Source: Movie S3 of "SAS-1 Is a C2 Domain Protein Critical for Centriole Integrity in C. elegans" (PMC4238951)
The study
The authors study sas-1, a locus found in a screen for parental-effect embryonic lethal mutations in the worm C. elegans. They compare early embryos of wild type and sas-1 mutants by live imaging, antibody staining and electron microscopy, and ask what the gene does and whether it is needed from the father, the mother or both.

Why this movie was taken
It is one of several recordings describing how sas-1(t1476) mutant embryos go through their first cell cycles; a wild-type embryo was filmed for comparison. t1476 is a temperature-sensitive allele; the embryo comes from homozygous mutant animals, probably at the restrictive 24°C (the caption gives no temperature). Single-panel, label-free, greyscale DIC time-lapse of one embryo, with no fluorescent markers. Filming starts at pronuclear appearance and runs until the end of the second cell cycle. One frame every 5 s, 426 frames; the printed clock (h:min:s from movie start, then frame number) runs from 0:00:00 to 0:35:25. Embryos are about 50 µm long; no scale bar.

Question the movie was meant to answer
How do the pronuclei, spindle and cell division behave during the first two cell cycles of a sas-1(t1476) mutant embryo?

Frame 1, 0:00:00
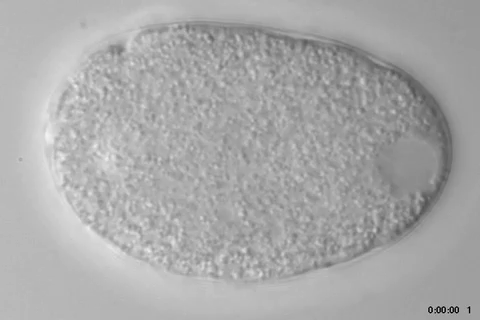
This is a one-cell *C. elegans* embryo inside its eggshell, its cytoplasm packed with yolk granules and other organelles. In DIC, nuclei and spindles show up as smooth areas because they exclude these granules. Normally the oocyte supplies a pronucleus and most of the cytoplasm, while the sperm brings the other pronucleus and the embryo's only pair of centrioles. These recruit maternal pericentriolar material to form two centrosomes, whose microtubules bring the pronuclei together and build a bipolar spindle. Posterior displacement of that spindle makes the first division unequal, giving a larger AB and a smaller P1. Each centriole pair must also duplicate for the next spindles, so counting spindle poles over two cycles tests centriole inheritance and duplication. The movie asks where this sequence fails in sas-1(t1476).

The zygote is undivided and in interphase or early prophase: one pronucleus, about 8 µm across and already swollen, lies against one pole. Its position suggests the sperm pronucleus, which would make that end posterior. The oocyte pronucleus is not clear, and is perhaps out of focus near the opposite pole. A shallow notch near that pole suggests cortical contractility. No spindle or clear aster is visible, and centrioles are too small to resolve here.

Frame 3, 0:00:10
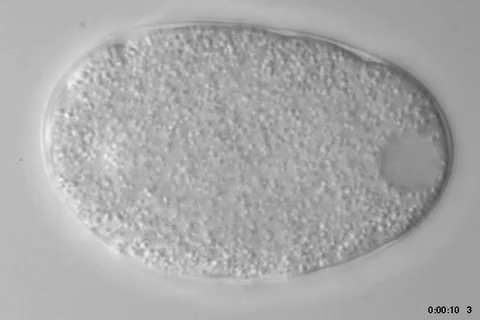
The zygote's actomyosin cortex is still active, while its visible pronucleus stays put. Within 10 s, the notch near the presumed anterior pole becomes shallower, and the membrane on the opposite flank of that half changes its small indentations. Ruffles that form and relax over seconds fit brief pulses of cortical myosin contraction, which in wild-type zygotes accompany polarity establishment and become confined toward the anterior. Yolk granules also rearrange beneath the membrane, but a slight focus change could account for part of that, so I would not infer directed cytoplasmic flow from this interval.

The pronucleus keeps its size and smooth, round outline against the pole, so its envelope appears intact and migration has not visibly begun. No second pronucleus or clear aster has appeared. This tells us nothing yet about centrosome function: microtubule-driven pronuclear movements take minutes, so 10 s without displacement is not a defect.

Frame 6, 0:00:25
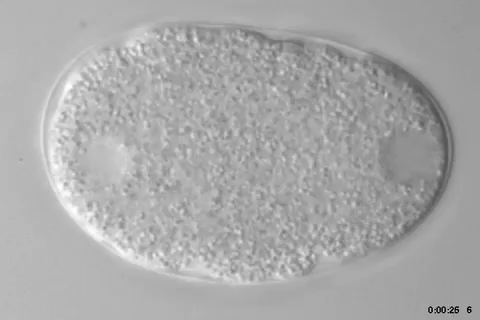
The zygote has two pronuclei at opposite ends and has not yet begun bringing them together. The second, about 6.5 µm across and smooth-edged, comes into view as the focus shifts, which confirms the earlier guess that it lay out of focus. It could not have formed at this size in 5 s. The two trade sharpness as focus changes, so they lie at different depths. The one pressed against the presumed posterior cortex is probably the sperm pronucleus and the slightly inset one the oocyte's, but DIC alone cannot prove parentage. The presumed sperm pronucleus looks at least 1 µm wider, perhaps partly because of depth; both have round outlines, which fits intact envelopes importing nuclear material in parallel. Two pronuclei argue that the embryo received both genomes, but say nothing about whether the centrioles are sound.

The cortex still ruffles, with indentations now along both flanks, including one in the presumed posterior half. Contractility is therefore probably not yet confined to the anterior, although the focal change exaggerates some of the difference.

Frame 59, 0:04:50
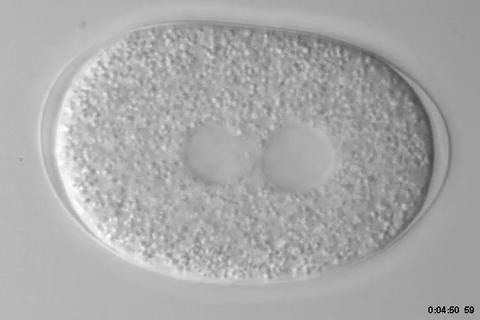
The zygote has brought its pronuclei almost into contact slightly posterior of mid-embryo, after assembling and relaxing a pseudocleavage furrow. Paired cortical ingressions are deepest around 0:01:55, nearer the presumed posterior, and are gone by 0:04:05. Ruffling fades and the cell draws back from the eggshell at both poles, so cortical contractility was regulated despite the mutation.

The presumed oocyte pronucleus drifts inward about 5 µm by 0:03:00, while its partner barely shifts until about 0:02:40. Both then speed up and converge at about 7 µm/min each, the presumed sperm pronucleus briefly at about 10. In other embryos, fast convergence depends on dynein pulling between the sperm asters and the oocyte pronucleus (PMC5838244), so some microtubule organization probably works here. It does not show how many centrosomes exist or whether their centrioles are intact.

In the wild-type embryo filmed for comparison, the oocyte pronucleus makes a late dash at roughly 20 µm/min, and meeting occurs about 65% of the way to the posterior pole; here there is no such dash and they meet at about 55%. The shared, slower approach could reflect a weaker pull from the sperm aster or mistaken parentage, so I keep the axis provisional. Both pronuclei have enlarged, the presumed sperm one to about 9 µm and its partner to about 7.5 µm, consistent with continuing import before envelope breakdown.

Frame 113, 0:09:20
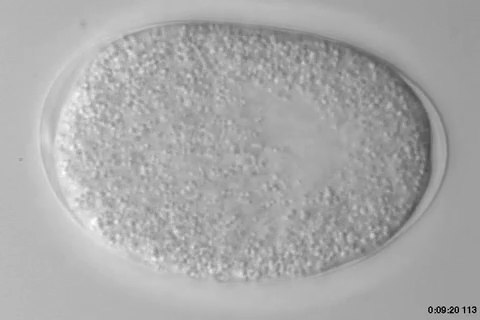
The zygote has joined its pronuclei and entered mitosis, but it has not formed a recognizable bipolar spindle along its long axis. The nearly touching pronuclei first move together about 4 µm anteriorly, to mid-embryo, and press together by 0:06:20, so centering forces work. The pair does not turn: the pronuclei stay one behind the other along the long axis until breakdown, whereas in the wild-type embryo filmed for comparison they rotate by about 65° within 90 s of meeting, bringing the centrosome axis lengthwise. Their envelopes then break down progressively: outlines blur and the joint clear area shrinks through 0:07:50, with the presumed posterior rim lasting longest. Entry into mitosis therefore seems intact.

The clear zone becomes elongated across the embryo by 0:08:35, then tilts and shifts about 5 µm toward the presumed posterior by 0:09:20. That shift suggests microtubule forces still act asymmetrically and modestly supports the provisional axis.

A small pointed clearing ahead of the posterior rim and a broader one on one flank appear around 0:07:15 and may be aster regions, but there are not two convincing asters or a visible chromosome plate. Missing rotation fits too few functional centrosomes, perhaps because sperm centrioles failed; a bipolar spindle that is unrotated or tilted out of focus remains possible. DIC cannot count the poles here, and how the cell divides should help discriminate.

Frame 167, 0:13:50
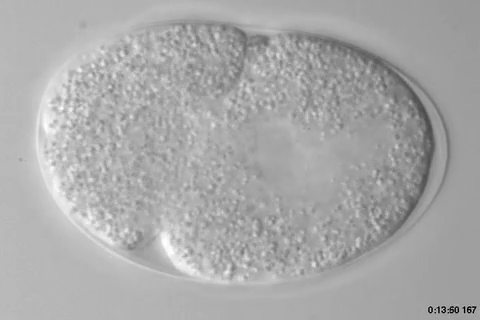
The zygote has begun cytokinesis without visibly separating chromosomes into two sets. Furrowing starts around 0:10:50, roughly three minutes after envelope breakdown, so mitotic exit and cortical contraction seem to proceed; the wild-type embryo filmed for comparison furrows after about two.

The clear mitotic zone stays single in the presumed posterior half. It stretches as an oblique band from about 16 to 21 µm by 0:11:00, then becomes a lobed patch with an arm toward that pole. The stretching could come from an obliquely placed bipolar spindle, but no separate clear areas gather at its ends and none forms anteriorly, as they do in the wild type during furrowing. This favours one dominant, probably monopolar, microtubule array. DIC still cannot exclude a collapsed spindle or a second pole out of focus.

The furrow starts asymmetrically: one flank ingresses near the anterior pole, then moves about 8-10 µm toward mid-embryo, with transient blebs at its lip; the other deepens mainly after 0:12:20. In other zygotes, asters inhibit nearby cortical contraction (PMC9799973), so an off-centre array could place the furrow anteriorly. Its two sides have not met.

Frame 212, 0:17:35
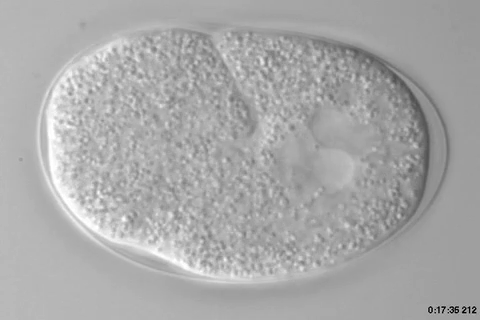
The embryo has left mitosis without segregating its chromosomes, and cytokinesis is now failing. Within the single clear zone, faint round outlines appear from about 0:14:00 and become four separate, smooth-edged nuclei by 0:15:40, the larger about 5 µm across. All lie in the presumed posterior half, with none visible anteriorly. Envelopes have probably reassembled around scattered chromosome groups that no bipolar spindle had gathered or separated, and the nuclei swell as import resumes. This strengthens the case for a monopolar or disorganized spindle, but the number of nuclei does not give the number of poles. By 0:17:35 fewer are distinct, through overlap, defocus or possibly fusion.

One furrow flank keeps ingressing to about mid-embryo, and by 0:16:10 the opposite one has come within roughly 7 µm of it. The opposite one then retracts, shortening from about 0:16:20 and opening into a shallow hollow by 0:17:35. Cortical contraction therefore worked, but the furrow was not completed, probably because no central spindle stabilized it. The remaining membrane fold still leaves one continuous, multinucleate cytoplasm.

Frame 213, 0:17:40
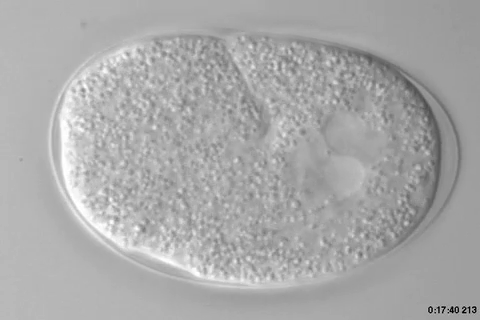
The embryo stays in the same state across these 5 s: one continuous, multinucleate cytoplasm, probably in interphase of the second cycle. The eggshell, membrane fold and nuclei all shift together by about 1-2 µm, so the whole embryo moved in the field, and this should not be read as nuclear migration or cytoplasmic flow.

Relative to the shell, the two distinct nuclei keep their smooth edges and close spacing in the presumed posterior half, beside a paler clear area that may be a third nucleus out of focus. Their envelopes therefore still appear intact, with no sign of renewed mitotic entry. The remaining fold still ends near mid-embryo, and the opposite flank keeps its shallow hollow. The fold has neither sealed nor visibly retracted further, but 5 s is too short to tell whether it has stabilized or is regressing slowly. Nothing here adds evidence about the number of centrosomes; the next spindle should be more informative.

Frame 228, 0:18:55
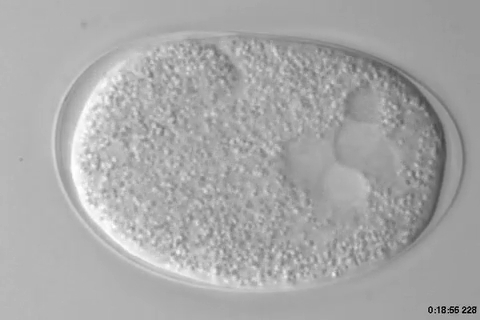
The embryo is undoing its failed cytokinesis and becoming a single multinucleate cell. The membrane fold still reaches about mid-embryo at 0:18:05, then its tip retreats to the flank it came from, leaving roughly half its length by 0:18:55, about 5-6 µm. The opposite hollow flattens by about 0:18:20, and the anterior surface rounds off, pulling slightly away from the eggshell. Furrow contractility has probably been switched off as the cell cycle advances. With no central spindle or midbody to anchor it, cortical tension would pull the fold open.

In the presumed posterior half, four abutting nuclei are now distinct: three of about 6-7 µm and a smaller one near the flank. This argues against the fusion I suggested earlier; the missing nuclei were probably overlapping or out of focus. The nuclei look larger, consistent with continued import, though focus contributes. Their smooth outlines indicate intact envelopes, so the second mitosis has not visibly begun. The anterior half still has no visible nucleus.

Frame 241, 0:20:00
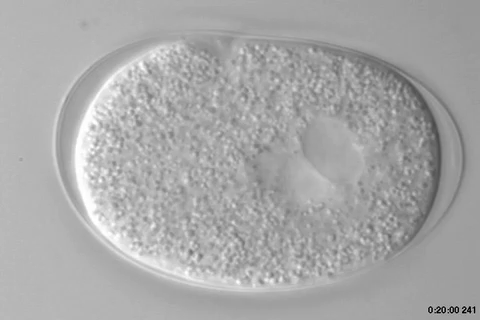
The embryo has almost finished reversing cytokinesis and is drawing its nuclei toward the middle of the shared cytoplasm. The membrane fold shrinks to a shallow notch at the flank by 0:20:00, so no partition remains between the anterior and posterior halves. The cell also pulls slightly further from the eggshell at its anterior pole, consistent with a cortex still under tension.

The large nucleus and its neighbours move together, about 4 µm anteriorly in 65 s, while the shell stays put. Microtubules from one or more associated asters probably center the cluster, as they center joined pronuclei in wild type; flow from the retracting fold could contribute. No aster is distinct enough to count centrosomes.

The large nucleus now spans about 8-9 µm and keeps a smooth outline, flattened against its neighbour, so its envelope appears intact. The small flank nucleus fades by 0:19:40, and the other two lose edge sharpness. Rotation of the cluster out of focus is likelier than envelope breakdown, although early mitotic entry is possible.

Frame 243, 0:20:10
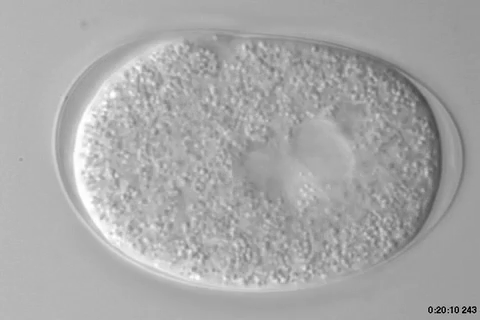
The embryo remains one multinucleate cell, probably still in interphase of its second cycle, with at least some of its nuclei intact. A small, smooth clear area reappears beside the large nucleus, on its posterior side toward the flank with the remaining notch. It is probably the small nucleus that faded by 0:19:40. It returns within 5 s as the focal plane shifts, too fast for a nucleus to assemble and swell, which supports the earlier reading that it was out of focus rather than breaking down. The large nucleus keeps its round outline, so its envelope still appears closed. The neighbouring clear area is blurred and now partly overlain by yolk granules, so its state is uncertain.

The large nucleus appears about 1 µm further anterior. Its previous speed of about 4 µm/min would account for roughly 0.7 µm in these 10 s, so centering has probably not stopped, with the focus change adding the rest. The notch persists, and no aster or spindle is distinct.

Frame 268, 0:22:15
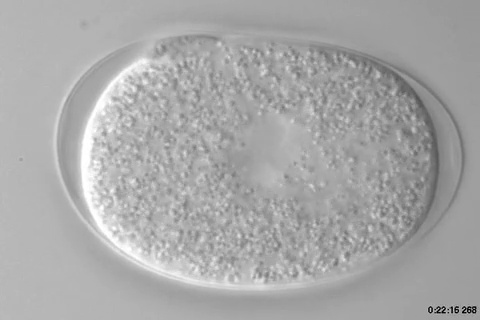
The embryo is entering its second mitosis, although the first one neither segregated chromosomes nor divided the cell. The large nucleus and its smaller posterior neighbour keep crisp outlines through 0:21:35. Both edges are then lost by 0:21:55, and granules encroach on the shrinking clear zone by 0:22:15. Loss of several outlines within about 20 s fits near-synchronous envelope breakdown, as expected in one shared cytoplasm, better than defocus alone. Coming about 14 min after the first breakdown, it suggests that the cell-cycle oscillator keeps running despite the failed division; AB in the wild-type embryo filmed for comparison breaks down after a similar interval.

Before this, the nuclei keep moving anteriorly, about 4 µm more by 0:21:10 and at much the same pace as before, and the clear zone ends near mid-embryo. This supports microtubule-based centering, since the fold had already nearly gone.

The cell also rounds up, pulling about 1 µm further from the anterior shell, consistent with rising mitotic cortical tension. A granule-filled lobe stays against the shell beside the old notch, perhaps leftover fold membrane or a local attachment. No bipolar spindle has appeared yet.

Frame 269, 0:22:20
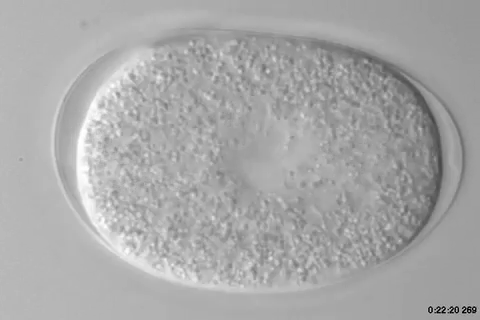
The embryo remains in early second mitosis, as one undivided cell whose nuclei have probably lost their envelopes. The focal plane shifts within these 5 s, and no crisp nuclear outline reappears at the new depth. The single clear zone near mid-embryo stays ragged, with yolk granules intruding along its margins. This strengthens the case for envelope breakdown over simple defocus, because the small nucleus had regained its edge after an earlier focus change. No second clear area, chromosome plate or paired asters can be seen, but microtubules may still be organizing the released chromosomes, so it is too early to call the spindle monopolar again.

The granule-filled lobe beside the old notch vanishes and the cell looks about 1 µm longer, both probably because another depth is in view rather than because the cortex relaxed. My earlier reading of a 1 µm anterior retraction as mitotic rounding is therefore less secure, since focus alone changes the apparent gap by a similar amount.

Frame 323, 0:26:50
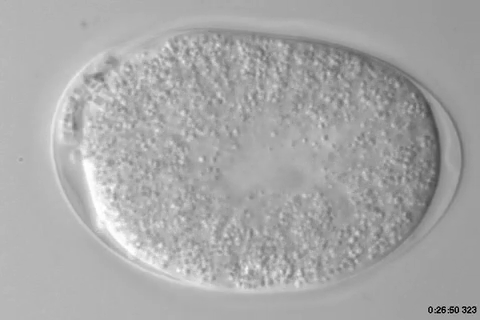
The embryo passes through its second mitosis without building a recognizable bipolar spindle, and its cortex then becomes active again as if attempting another cytokinesis. The clear zone stays single near mid-embryo, but broadens into an irregular patch roughly 15-20 µm along the long axis, with ragged extensions. No separate clear areas move apart and no chromosome plate appears. This again favours a monopolar or disorganized microtubule array, although DIC cannot count poles or exclude several small, poorly focused ones.

The anterior surface stays smooth until about 0:25:00. A pale swelling appears on its shoulder by 0:25:15 and holds granules by 0:25:35, and by 0:26:50 granule-filled protrusions fill the gap up to the eggshell. This is probably blebbing, as actomyosin tension drives cytoplasm out where membrane-cortex attachment is weak. It comes three and a half to four minutes after envelope breakdown and in the same anterior region where the first furrow started with blebs, so it probably marks mitotic exit. No deep furrow or reformed nucleus is visible yet.

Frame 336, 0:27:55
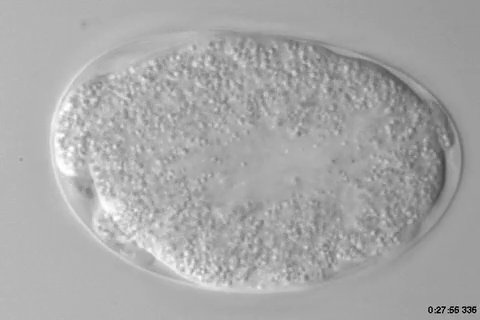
The embryo's cortex is now contracting over most of its surface, but this force is not focused into a cleavage furrow. At the anterior pole, the protrusion fills with yolk granules and by about 0:27:35 is a broad lobe against the eggshell, while the adjacent shoulder sinks away from the shell. A second bleb starts on the other anterior flank at 0:27:45 and contains granules by 0:27:55. The posterior half, smooth until about 0:27:20, then becomes faceted and sends out a small bleb near its pole. Actomyosin tension probably squeezes cytoplasm into weakly attached membrane. Spread to both ends fits a global mitotic-exit signal without a well-placed central spindle to focus it.

The clear zone lengthens to about 20 µm, with ragged arms toward the anterior and both posterior flanks. Growing microtubule arrays probably push granules aside, though cortical squeezing could also stretch it. The arms could mark more than one pole, so a strictly monopolar second spindle is less secure. No separate chromosome sets or re-formed nuclei are visible.

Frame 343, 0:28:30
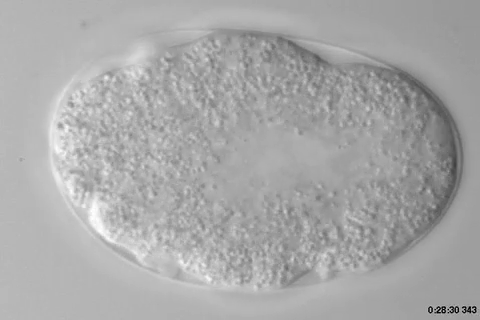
The embryo's cortical contraction is shifting from scattered blebbing to shallow ingressions on its flanks, while the poles relax outward. Between 0:28:10 and 0:28:30 a hollow about 2-3 µm deep forms on one posterior flank. A smaller notch with a clear bleb beside it opens roughly opposite. Over the same period cytoplasm fills the posterior gap by 0:28:20, and granules flood the space between the two anterior blebs by 0:28:30. Actomyosin tension along the flanks probably squeezes the incompressible cytoplasm into both ends. The paired hollows may be an early second furrow, but they are shallow and could be transient ruffles; a bend also persists on the anterior flank.

The clear zone remains single. Its anterior arm is lost when focus shifts at 0:28:05, so my suggestion that the arms might mark several poles is weaker. No nuclear outlines have re-formed, and no separated chromosome sets are visible.

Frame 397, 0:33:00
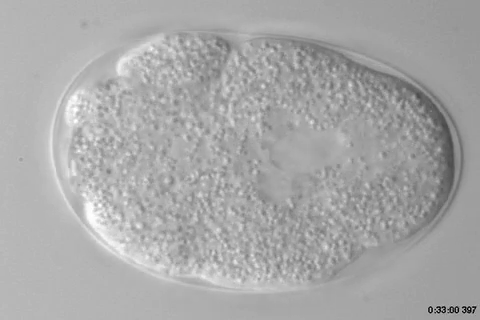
The embryo tries a second cytokinesis with several furrows at once, and most are already failing. The paired posterior hollows do become real ingressions: by 0:30:00 both flanks are cleft, and by 0:30:45 one crease runs obliquely almost to the clear zone, while further notches indent both anterior flanks. They never meet. The shallower posterior furrow is gone by 0:32:15, and the deeper one has opened to a hollow by 0:33:00. One anterior furrow instead deepens through 0:32:15 and still outlines a granule-filled lobe, while the anterior surface draws back from the shell. Without a central spindle, actomyosin probably contracts at several sites and cannot stabilize any of them.

Meanwhile the embryo leaves mitosis. A small round outline appears at the anterior end of the clear zone around 0:29:45, and by 0:30:45 several smooth lobes a few µm across scallop its edges, so envelopes are probably re-forming around scattered chromosome groups, about eight minutes after breakdown. The clear zone, over 20 µm long at first, is drawn together into a main patch about 10 µm across by 0:33:00, as expected when microtubule arrays disassemble. Defocus then blurs the lobes. No two sets move apart, so segregation has probably failed again; several poles remain possible.

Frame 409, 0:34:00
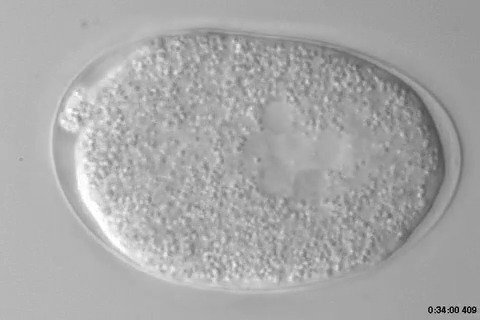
The embryo is settling into its next interphase and is again becoming one multinucleate cell. From about 0:33:30, the rounded lobes sharpen again within the clear zone. By 0:34:00 a round nucleus about 4 µm across is distinct on one side and an angular one on the other, with several scalloped outlines pressed between them. This supports the earlier reading that small nuclei were re-forming. The whole cluster has widened to about 14 µm, probably because import is swelling the closed envelopes, though a focus change helps reveal them. All the visible nuclei lie together, so segregation has very probably failed twice; their number still does not count poles.

The second cytokinesis also fails. The posterior hollow flattens by about 0:33:20. The last anterior furrow stays until 0:33:40, then is lost by 0:34:00, although a focus change may exaggerate its speed. The cortex smooths and draws 2-3 µm from the shell at both poles, consistent with tension evening out across the surface. One granule-filled anterior bleb remains, its base narrower, but DIC cannot show whether it has pinched off.

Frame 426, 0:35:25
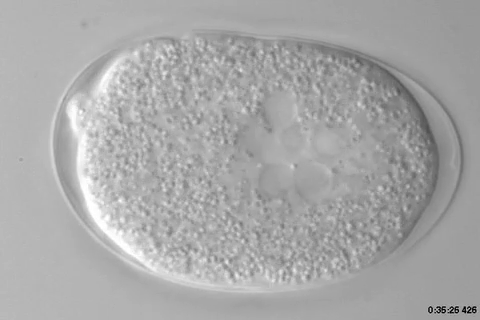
The embryo ends the movie as one undivided cell in early interphase of its third cycle, with its chromatin split among at least five nuclei. The scalloped outlines resolve by 0:35:25 into separate smooth-edged nuclei about 3-5 µm across. Envelopes have evidently closed around several chromosome groups, and continued import probably rounds them up, although focus helps reveal them. Their unequal sizes suggest unequal chromosome shares. All remain in one cluster, with none visible anteriorly.

The anterior bleb shrinks to a small tip, probably as its cortex rebuilds and pulls cytoplasm back. At 0:34:15 its base is broadly continuous with the cell, making the pinching-off I raised earlier unlikely. No furrow remains apart from a slight flank notch.

Cell-cycle progression and cortical contraction thus outlast two mitoses in which no chromosome sets visibly separate. Defective centrioles are a likely cause: in other work SAS-1 is dispensable for starting centriole assembly but needed to keep centrioles intact (PMC12599939). Showing it here, and assigning paternal or maternal origin, needs centriole markers, electron microscopy and crosses.

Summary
A zygote normally uses the sperm's centrioles to build two centrosomes, whose microtubules unite the pronuclei, form a bipolar spindle and help place the furrow. Here two pronuclei sit at opposite poles (visible by 0:00:25), nearly meet near mid-embryo by 0:04:50 and press together by 0:06:20, after a pseudocleavage furrow has formed and relaxed. The pair centers but does not rotate. Its envelopes break down by about 0:07:50, but only one irregular clear zone follows. Furrowing starts around 0:10:50; four nuclei re-form by 0:15:40, all in the presumed posterior half, and the furrow regresses by about 0:20:00. The nuclei move toward mid-embryo and lose their outlines by about 0:21:55. Again no recognizable bipolar spindle appears. The cortex blebs from about 0:25:15 and furrows at several sites around 0:30:00–0:32:15, while small nuclei begin re-forming from about 0:29:45; then the cortex relaxes. The embryo ends undivided, with at least five nuclei. Its cell cycle and cortical contractility therefore kept running, while chromosome segregation and cytokinesis visibly failed twice.

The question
The movie answers this partly. Pronuclei move, meet and center (0:00:25–0:06:20), but without the wild-type oocyte pronucleus's late dash or the rotation of the joined pair. Division clearly fails: at 0:13:50 furrows flank a cell with a single clear zone, at 0:20:00 the cell is undivided with clustered nuclei, and at 0:35:25 it is undivided with at least five. Spindle behaviour is less certain. One clear zone in each mitosis (0:13:50, 0:27:55) argues against normal bipolar spindles and favours a monopolar or disorganized array. Sibling mutants help: where the second spindle is reported as bipolar (Movie S2) or tripolar (Movie S4), nuclei re-form far apart, which never happens here. Still, DIC cannot count poles, nor can one embryo show whether centrioles were missing, unduplicated or unstable, or which parent is responsible. Other work finds SAS-1 needed for centriole integrity rather than for starting assembly (PMC12599939).

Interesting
1. The first furrow begins anteriorly on one flank and travels toward mid-embryo; the second attempt has several furrows. Asters inhibit nearby contractility in other zygotes (PMC9799973), and may position contraction here without a central spindle able to stabilize it. The behaviour is clear, the cause moderately likely. Image myosin, tubulin and central-spindle markers together, and compare with *zyg-1* embryos that have monopolar spindles.

2. Both pronuclei converge at about 7 µm/min, whereas the wild-type oocyte pronucleus in Movie S1 dashes at about 20, and the joined pair stays unrotated where the wild type turns about 65°. Too few or weak asters could explain both; confidence is moderate, with one control embryo. Mark paternal chromatin, PAR-2, microtubules and centrosomes, and track several embryos.

3. Envelope breakdowns are about 14 minutes apart, much as from zygote to AB in Movie S1, yet mitosis itself looks longer: from breakdown to the first re-formed outlines takes about 6 and then 8 minutes, against about 4.5 in the wild-type first division. The oscillator tolerates failed division, and a spindle-checkpoint delay is possible, but temperatures may differ. Time histone- and envelope-labelled embryos against wild type at the same temperature, with and without MDF-1/Mad1.

